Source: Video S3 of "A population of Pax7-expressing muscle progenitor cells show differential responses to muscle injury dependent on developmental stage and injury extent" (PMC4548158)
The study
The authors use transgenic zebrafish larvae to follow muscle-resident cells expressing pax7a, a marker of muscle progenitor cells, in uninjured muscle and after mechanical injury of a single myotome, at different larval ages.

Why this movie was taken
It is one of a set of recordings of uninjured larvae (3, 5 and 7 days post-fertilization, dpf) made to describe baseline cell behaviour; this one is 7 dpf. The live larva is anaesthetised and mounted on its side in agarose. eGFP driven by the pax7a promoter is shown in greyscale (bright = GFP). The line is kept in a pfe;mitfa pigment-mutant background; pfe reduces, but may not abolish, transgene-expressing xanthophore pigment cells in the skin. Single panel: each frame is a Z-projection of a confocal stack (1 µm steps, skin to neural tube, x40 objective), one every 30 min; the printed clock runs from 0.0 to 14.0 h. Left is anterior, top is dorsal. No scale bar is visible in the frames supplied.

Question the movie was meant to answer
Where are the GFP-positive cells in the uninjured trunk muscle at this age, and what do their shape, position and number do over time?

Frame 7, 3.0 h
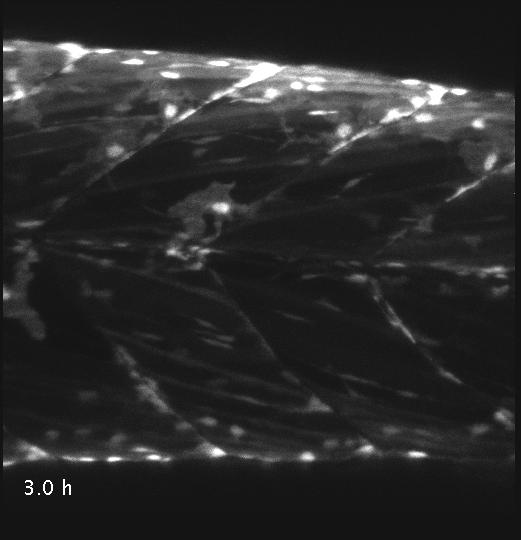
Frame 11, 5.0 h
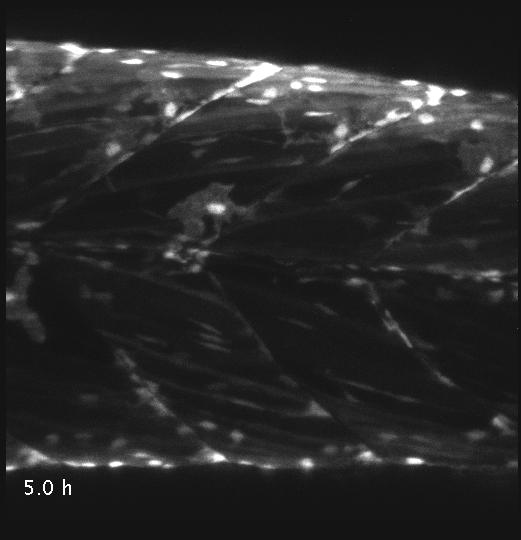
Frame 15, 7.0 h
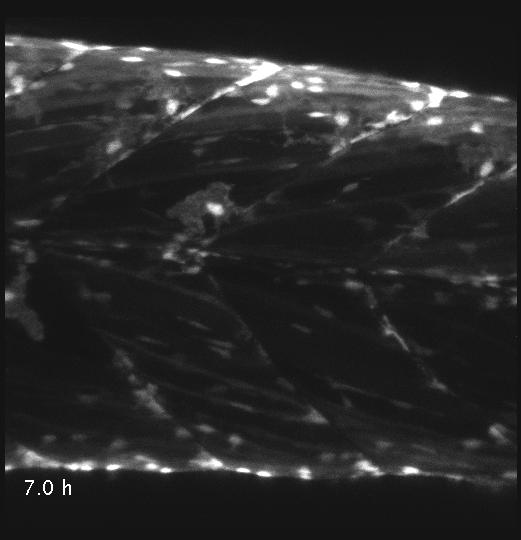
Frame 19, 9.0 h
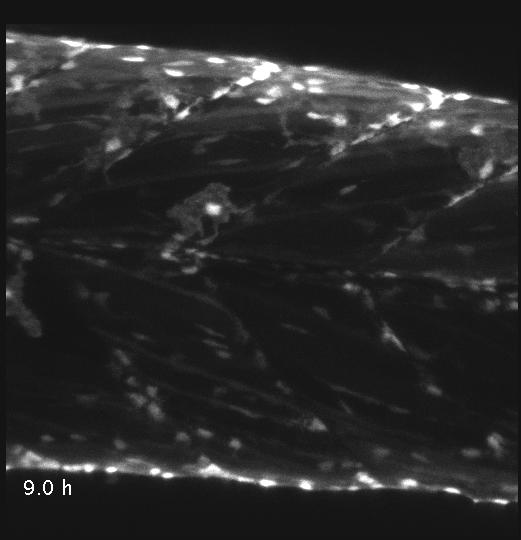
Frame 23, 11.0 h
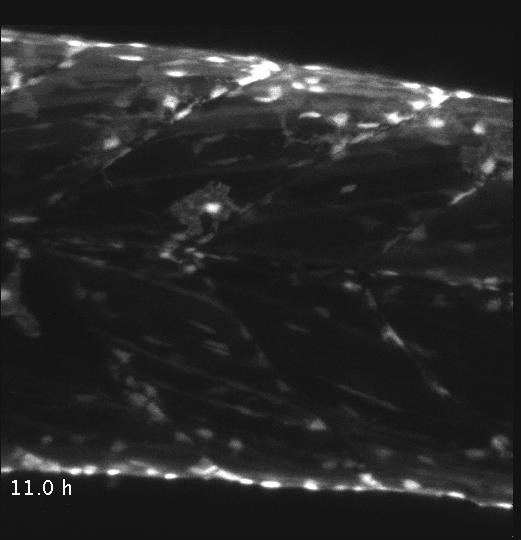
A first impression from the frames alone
Two aligned GFP-positive profiles close up into one straight rod that does not come apart again. Seen: an anterior streak and a posterior spindle, joined at most by a faint thread at 3.0 h, converge along one line and read as a single rod from about 10-11 h to 14 h. The joined profile looks shorter and more even than the earlier span of the two parts, so it is not just a thread brightening between fixed ends. The ventral trio nearby repeatedly overlaps and separates in the same recording, but this pair does not. Known: muscle progenitors can fuse with each other or with fibres. Inference: a candidate for progenitor-progenitor fusion or nascent myotube formation without injury. A sliding cell stopping in line with a neighbour would look the same in a Z-projection.

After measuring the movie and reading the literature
Two aligned muscle-precursor profiles close into one rod
Once in one movie of uninjured muscle in a week-old zebrafish larva, two glowing spindle-shaped profiles lying in line closed up into one rod about 40 µm long over roughly three hours, but the movie cannot show whether two cells fused, two cells only touched, or one stretched cell shortened.

The tests that could show fusion (depth, membrane, nuclei, colour mixing) cannot be run on this file. What follows is one event in one larva.

Muscle precursors in the week-old zebrafish lie between fibres as thin spindles. In the ventral myotome, just behind a triangular septal cell, an anterior streak and a posterior spindle lie in line, with peaks about 60 px (roughly 35 µm) apart. The signal between them stays at or below 0.30 of the peaks in all 17 frames from 1 to 9 h, then reaches 0.61-0.90 in all 8 frames from 10.5 h to the end. Between 9 and 12 h the span shrinks from 87 to 65 px while the distance between two tissue landmarks grows by 6 px, so drift or compression cannot be the cause. Total signal falls about as much as that of neighbours. The closing-up is real.

Several results qualify the first reader's account. A thread joins the parts in 10 of 10 frames from 1 to 5.5 h, then is locally undetectable in four of the next five. A partial join at 5.0 h had reopened by 6.0 h, so 'does not come apart again' holds only for the last 3.5 h. The final rod keeps two shallow humps about 11 µm apart, clear in the mean but marginal in single frames and tested after the fact. The rear part dimmed before joining while the front did not. The larva also tilts, and the trio used as a contrast changes its spacing too.

The mechanism is untested. Two cells resting end to end (0.40) and one cell shortening (0.35) are nearly equal. Fusion (0.15) is possible, but the rod shortens instead of spanning the myotome and shows no abrupt change of level; in wounds, GFP filled a host fibre within 10 min of fusion. Projection of cells at different depths is 0.10.

No repeat was seen in four other movies, by eye only. The paper says that mid-myotome cells at 7 dpf occasionally change shape. Its Fig. 4C cuts this pair off at the edge, and it suggests fusion only after injury. The nearest study, PMC5667637, films a pax7a:GFP cell forming a myotube without injury at 3-4 dpf. What is left as new is a single end-to-end closing at 7 dpf: a reason to look at the original Z-planes, not evidence of fusion.

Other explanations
1. One bipolar cell with two bulges shortens. For: thread in 10 of 10 frames 3-12; colinear throughout; rear signal falls while front signal holds; the paper reports shape change in such cells. Against: the gap becomes undetectable in frames 13-17 in places; two bulges about 35 µm apart at first; two humps at the end. 0.35.
2. Precursor-precursor fusion or nascent myotube. For: join kept for 8 of 8 frames; Fig. S1 shows aligned GFP-positive profiles with more than one nucleus, but after injury. Against: the rod shortens and does not reach both septa; no abrupt change of level; an earlier partial join reopened; no direct test possible. 0.15.
3. Projection: cells at different depths lining up as the larva tilts. For: rod axis turns 16 to 22 degrees and nearby fibres turn as well; trio spacing changes too; rear part widens and dims in frames 14-17. Against: span falls 22 px in frames 19-25 while the landmark distance grows 6 px. 0.10.
4. Pure drift, bleaching, scaling or splice: not supported. Near 0.

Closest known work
Nearest: PMC5667637 (opened). Uninjured pax7a:GFP larvae filmed every 30 min at 3-4 dpf; precursors enter the myotome and one is filmed forming a myotube. Same: reporter gene, no injury, time-lapse. Differs: younger, and one cell extends rather than two profiles closing up.
PMC4920144 (opened): pax7a and pax7b reporter cells in wounds align, fuse and form nascent fibres. Differs: wounds; 3D and two-colour evidence.
PMC9399818 (opened): clones form nascent fibres without injury between 6 and 13 dpf, and colour mixing shows fusion. Differs: sampled over days, no joining event filmed in the passages I read.
PMC4548158 (source; opened): shape change at 7 dpf; possible fusion after injury.
Left as new: one end-to-end closing of two profiles at 7 dpf, mechanism unknown. I read passages of these papers, not all their movies.

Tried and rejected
- Could not be run: Z-plane depth, membrane or nuclear label, myogenin, dye or colour mixing, longer follow-up.
- Not run: a kymograph or automated search for similar pairs in this or the other four movies (no tool calls left).
- Laplacian blob tracking jumped between objects and was replaced by the axis kymograph and correlation-tracked landmarks.
- Drift, myotome compression, bleaching and loss of one part as sole causes: rejected.
- My earlier statement that a thread is shown in all frames 3-29: withdrawn. It is shown in frames 3-12; later the averaging window includes the spindle edge and the local fits fail in frames 13, 14, 16 and 17 at 46 px.
- Smooth single hump for the final rod: disfavoured on the mean profile only, post hoc.
- Trio as a reversible-contact control: rejected, because it measures side-by-side spacing.

